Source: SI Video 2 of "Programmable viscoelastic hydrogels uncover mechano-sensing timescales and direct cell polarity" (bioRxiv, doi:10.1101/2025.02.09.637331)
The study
The authors grow MDCK (dog kidney epithelial) cells as multicellular cysts inside DyNAtrix, a synthetic gel carrying RGD adhesion peptides and held together by DNA crosslinks. They vary the gel's stiffness and how fast it relaxes stress, and study apical-basal polarity. A switchable crosslinker lets them change relaxation during culture by adding a DNA strand, the "fragilizer", which shortens the crosslink's overlap and makes the gel relax stress faster.

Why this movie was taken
To follow a cyst live after the switch. Cysts were first grown in slow-relaxing gel; for the matching figure, fragilizer was added on day 4 and times count from its addition. The cells express E-cadherin-mNeonGreen (cell-cell junctions) and podocalyxin-mScarlet (apical membrane). The colours are not stated for this file; most likely green is E-cadherin and magenta is podocalyxin. Single-panel confocal view of one cyst, one frame every 2 h for about 72 h (37 frames). Printed clock in h:min:s; scale bar 10 µm.

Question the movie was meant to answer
Do the shape of the cyst and the location of the two markers change after the gel is switched, and if so, when and how quickly?

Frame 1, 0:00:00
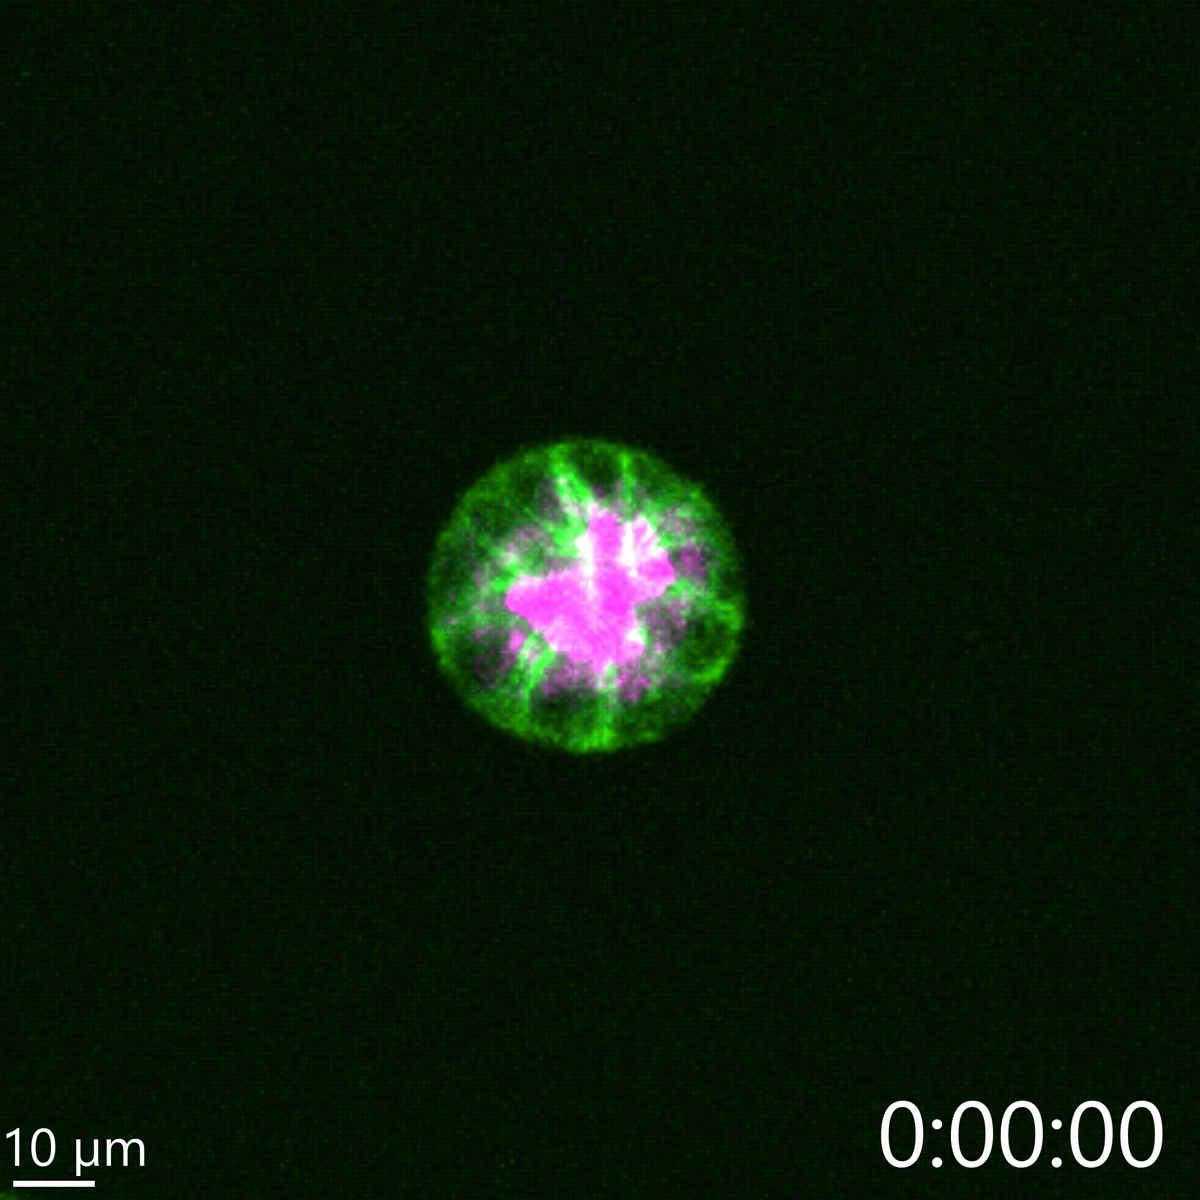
This MDCK cyst starts as a compact epithelial ball with its apical side facing inward. Its cells surround a shared centre, gripping one another through E-cadherin and, presumably, the gel's RGD peptides through integrins at their outer, basal surfaces. In other MDCK cultures, matrix signals through integrins tell cells which side is basal, so podocalyxin is removed from the periphery and carried to a central apical surface. Podocalyxin's charged, sugar-rich ectodomain then helps the facing membranes separate into a lumen.

Taking the likely marker assignment, podocalyxin is concentrated in a lobed central domain and absent from the gel-facing rim, while E-cadherin marks radial cell-cell contacts and, more weakly, the outer cell edges. Fainter podocalyxin patches around the centre are probably subapical vesicles. No clear signal-free cavity is visible; the lumen may be narrow and folded, or bright apical membrane above and below the plane may hide it. The cyst is about 39 µm across, nearly circular and smooth-edged, as expected if junctional and cortical tension, together with gel confinement, hold it compact.

The fragilizer lets the surrounding crosslinks yield faster. The test is whether an already polarized epithelium keeps this order once its matrix can flow, or changes shape and relocates its apical membrane.

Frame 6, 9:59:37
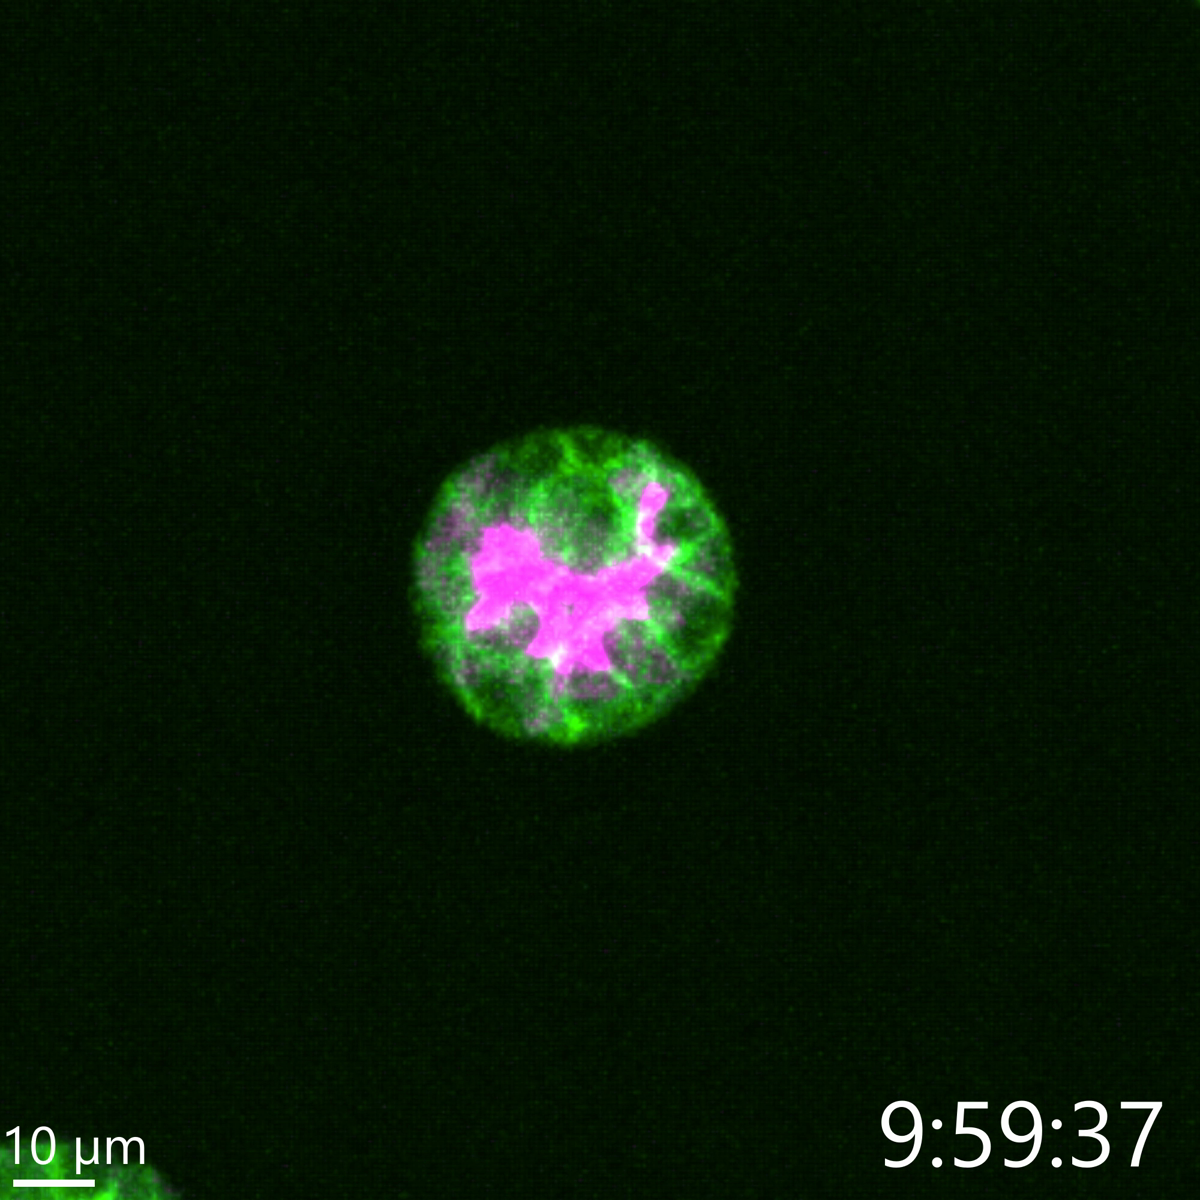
Ten hours after the switch, the epithelium is still polarized inward, but its cells and apical surface are rearranging inside an almost unchanged outline. The cyst stays round and about 39 µm across, so any faster yielding of the gel has not yet let it spread or protrude. The podocalyxin domain keeps its broad, lobed form for about six hours, then by eight hours is split into arms around a rounded cell profile that reaches toward the centre. One narrow arm now extends between cells toward the periphery but stops short of the basal rim.

This probably reflects cells shifting or bulging against a shared, folded apical surface. Cyst rotation, common in MDCK cultures, or a change of optical plane could also bring different cells and lumen branches into view. Fainter podocalyxin now lies farther out in some cells, probably in vesicles. That could be early apical trafficking toward the periphery, but without a continuous outer podocalyxin layer it is not polarity inversion.

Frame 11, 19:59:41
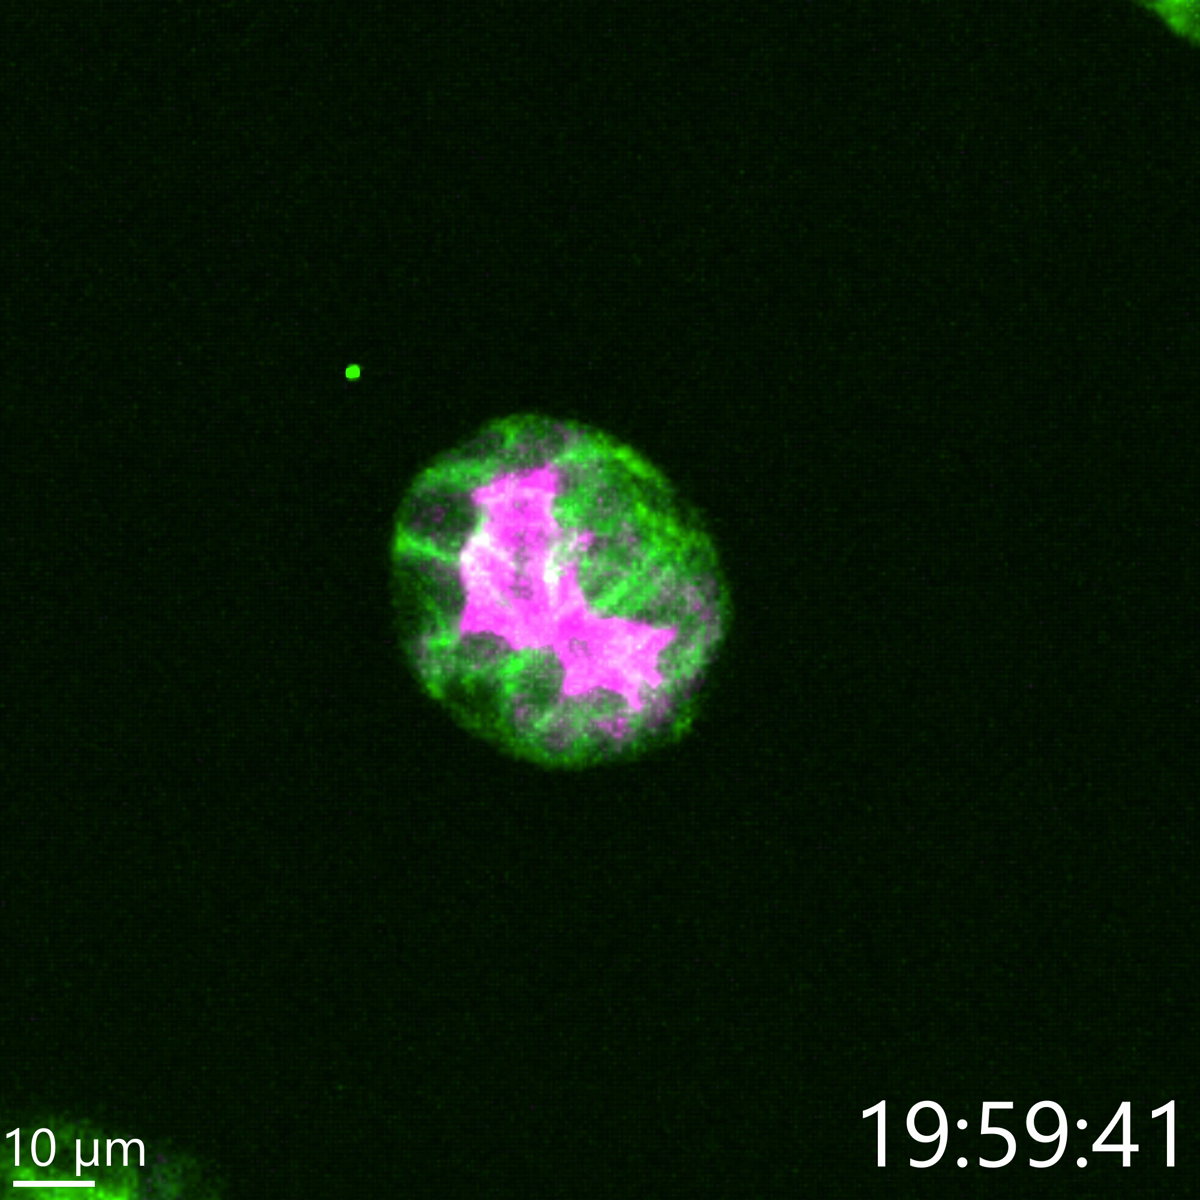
The epithelium has begun to lose its round outline while keeping its apical surface inside. The cyst stayed near 40 µm across with brief flattening or angular bulging of its edge, and by twenty hours it is a slightly lopsided oval, roughly 45 by 40 µm. This could be the first sign that cell forces or growth can now displace the faster-relaxing gel, but rotation of a non-spherical cyst through the focal plane would look similar.

Podocalyxin remains one branched internal domain and still forms no layer at the gel-facing rim. Its arms change between two-hour frames, one coming close to the rim at sixteen hours before its outer tip is lost, so the shift is not steadily outward. Bright E-cadherin lines crossing the domain probably mark junctions between apical surfaces seen face-on, which favours a folded lumen lining. Small podocalyxin-poor gaps at sixteen hours may be lumen space or intruding cells; they do not persist as an open cavity.

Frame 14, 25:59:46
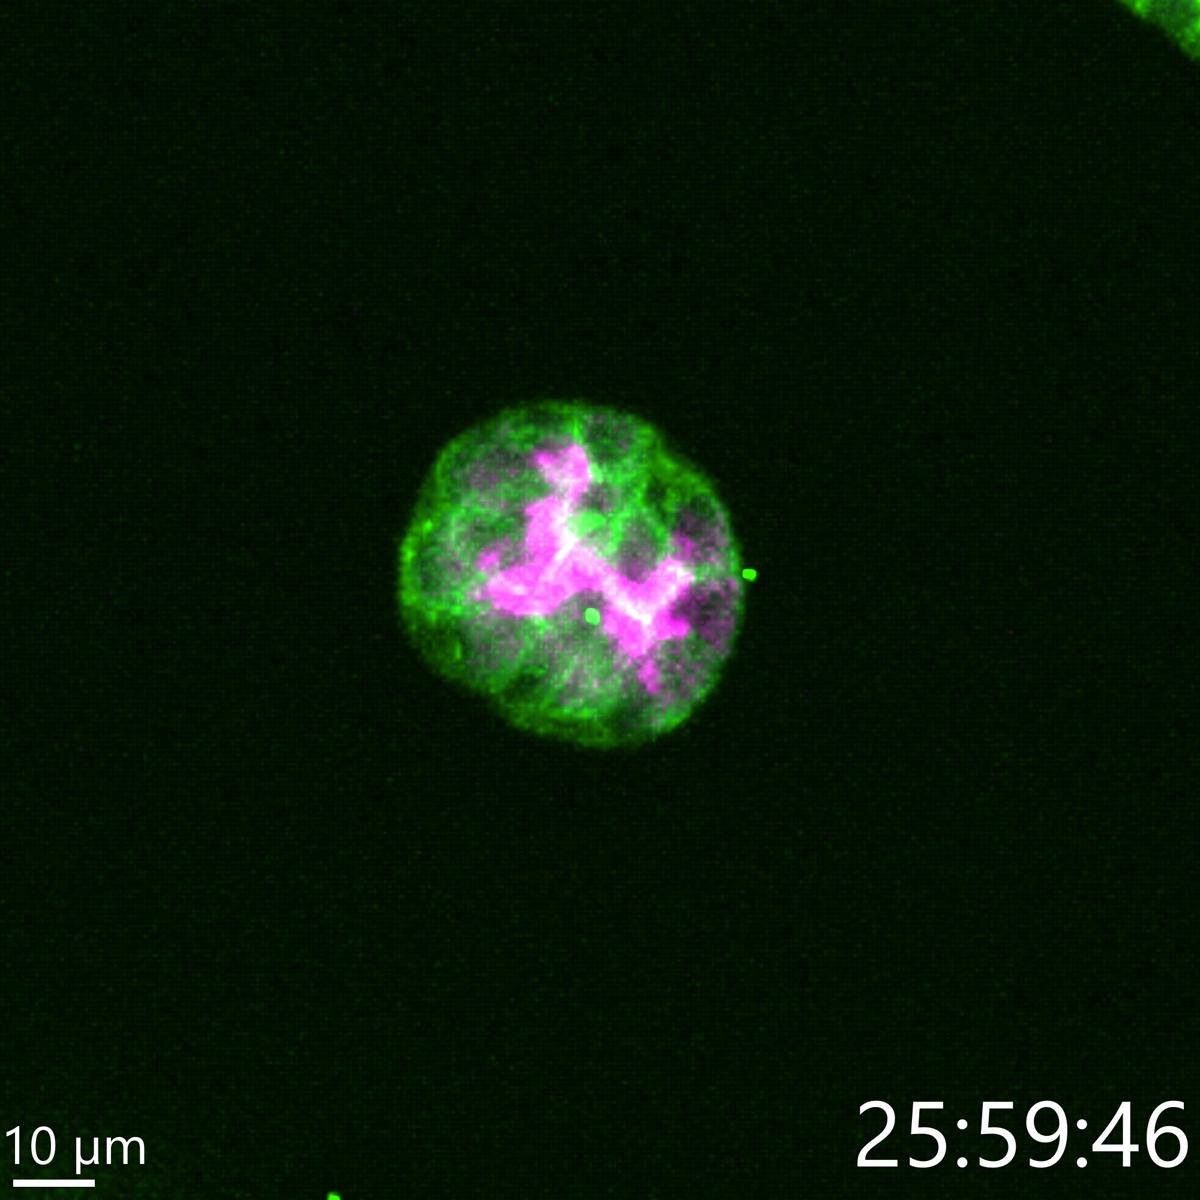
The epithelium is still polarized inward, but the apical surface it shows in this plane has been rearranged into narrower branches. Podocalyxin first curves around a central region crossed by E-cadherin lines, then at twenty-four hours rings a rounded profile, and by twenty-six hours forms thin, connected arms between cells, with the brightest domain about a quarter to a third smaller than at twenty hours. Cells may be bulging inward and pressing their apical surfaces together, narrowing a folded lumen. Such large changes between two-hour frames fit cyst rotation or a focal shift equally well, so they do not show apical membrane being lost.

The mild loss of roundness seen at twenty hours persists: the long axis swings at twenty-two hours but then returns, and the cyst is about 46 by 41 µm at twenty-six, against nearly circular at the start. Shallow notches in the rim probably mark boundaries between bulging cells. Diffuse podocalyxin lies close to the basal edge in a few cells, but the outermost 1.5 µm carries no more of it than at 0 h, apart from a trace. The cyst is deforming without gradually gaining an outer apical layer, so inversion is still not evident.

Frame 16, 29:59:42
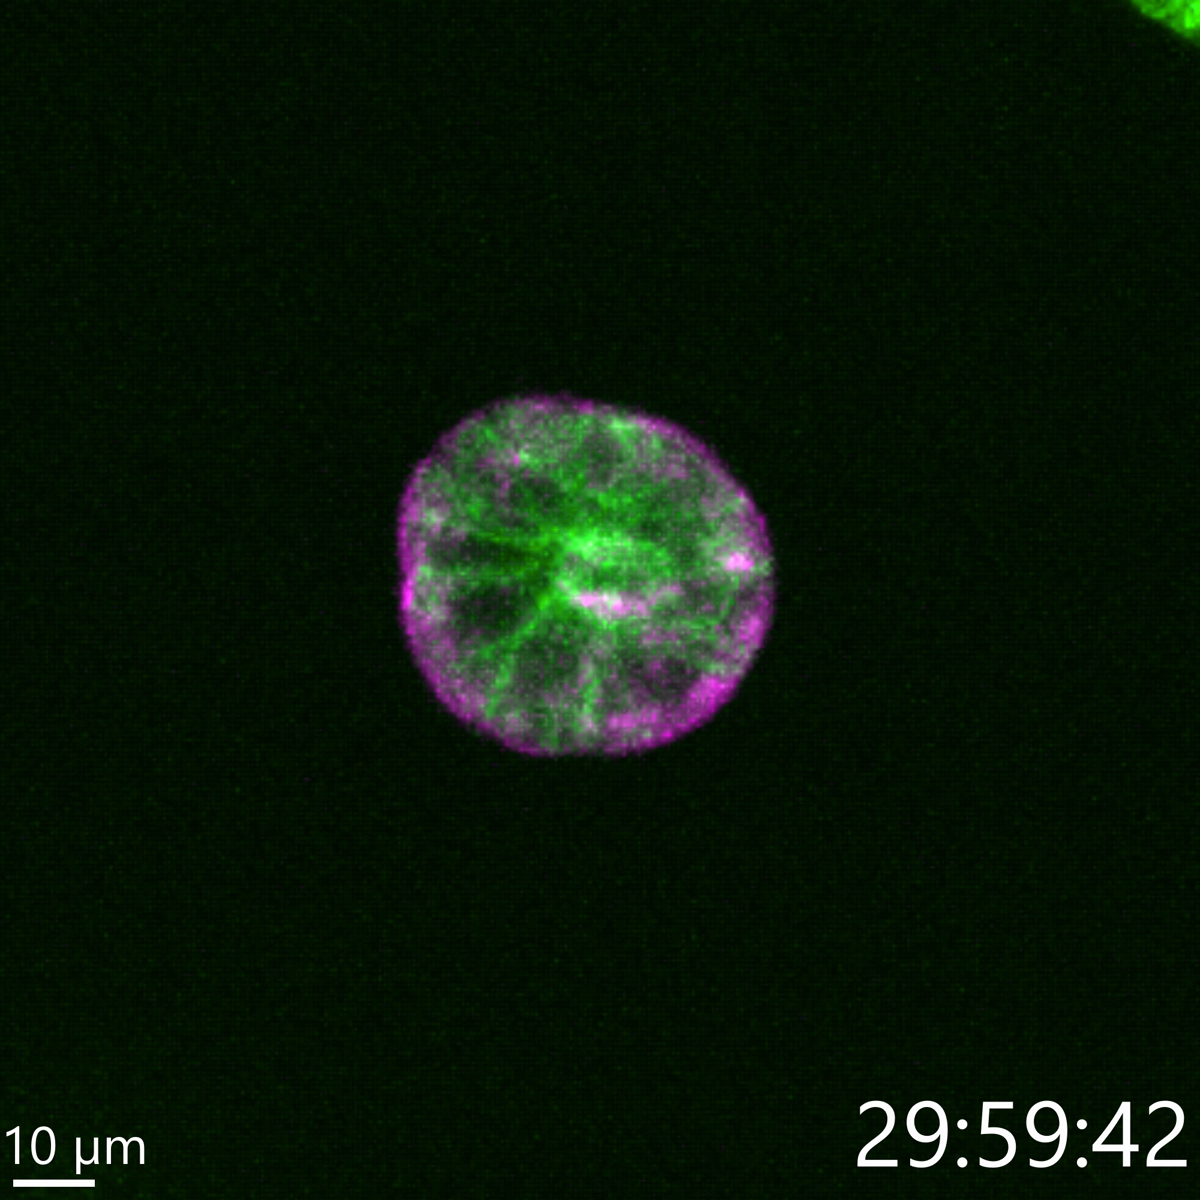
The cyst is now inverting its polarity: its gel-facing surface takes on apical identity within a single two-hour interval. Podocalyxin in the outermost 1.5 µm rises about fourfold between twenty-six and twenty-eight hours, while E-cadherin there falls by about a third. Two bright internal domains remain at twenty-eight hours, so old and new apical surfaces coexist. By thirty hours the outer layer is nearly continuous, and only a central streak and a small patch near the rim remain inside. A focal shift might hide part of the internal domain, but would not create this rim.

E-cadherin contacts are curved and disordered at twenty-eight hours, then converge on the centre by thirty, so cells stay joined as their poles switch. At twenty-eight hours one bright podocalyxin arm reaches the cyst margin beside a shallow notch. The folded lumen may therefore be opening to the gel there and turning its apical surface outward; alternatively, each cell moves podocalyxin outward in vesicles. The outline looks closed at thirty hours, but a brief opening could fall between frames. The section is then about 49 by 45 µm, roughly 15% larger in area than at twenty-six hours. In other MDCK cultures, cysts grown with β1-integrin blocked are also inverted (PMC3399788); the faster-relaxing gel may weaken that basal cue.

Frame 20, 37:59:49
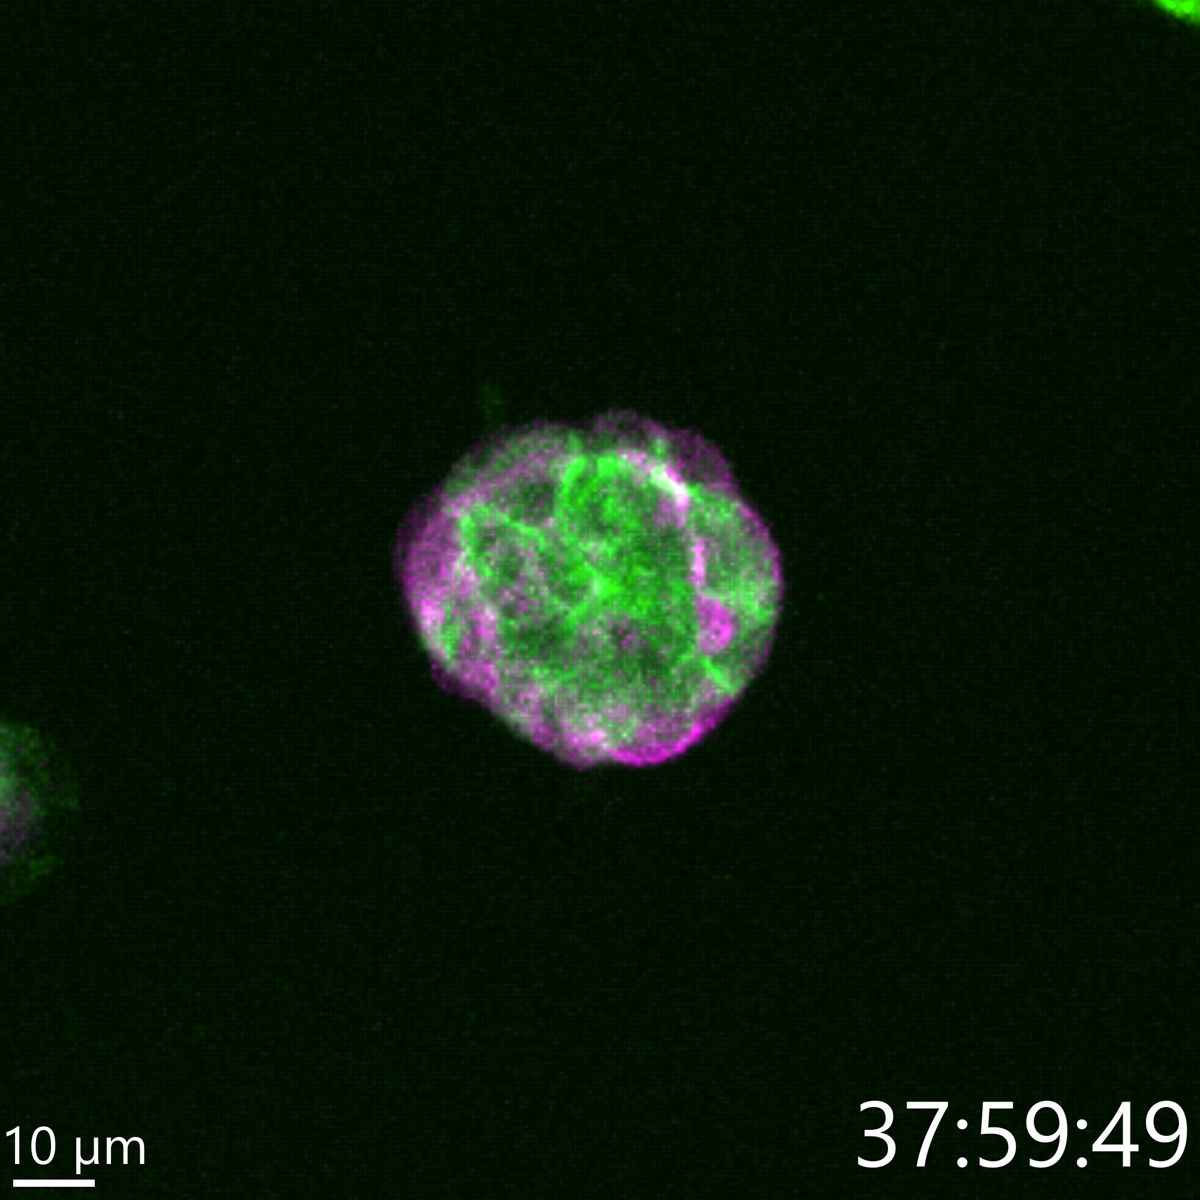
The cyst keeps its inverted polarity, but the new outer surface is becoming uneven as cells rearrange beneath it. The old central apical domain is largely gone: its streak is absent at thirty-two hours, and only a small spot shows at thirty-four. Its podocalyxin has probably moved outward or been internalized and degraded, though a focal shift could hide a remnant. E-cadherin contacts now meet at the centre and, by thirty-six hours, outline whole rounded cells, so adhesion persists.

At thirty-two hours, only hours after the switch, a shallow notch sets off one lobe of the surface; it smooths out by thirty-four to thirty-six. From thirty-two hours a podocalyxin arc also lies just inside the rim on one side. By thirty-eight hours arcs on opposite flanks partly enclose an E-cadherin-rich core, with paler, podocalyxin-positive bulges outside. The arcs may be apical surfaces that neighbouring cells have slid over, or small pockets between cells; the bulges could be flattened cells, blebs or slanted surface membrane. The section shrinks by about a tenth up to thirty-six hours, then partly recovers to about 48 by 44 µm with a bumpier outline, so this is local remodelling without net growth.

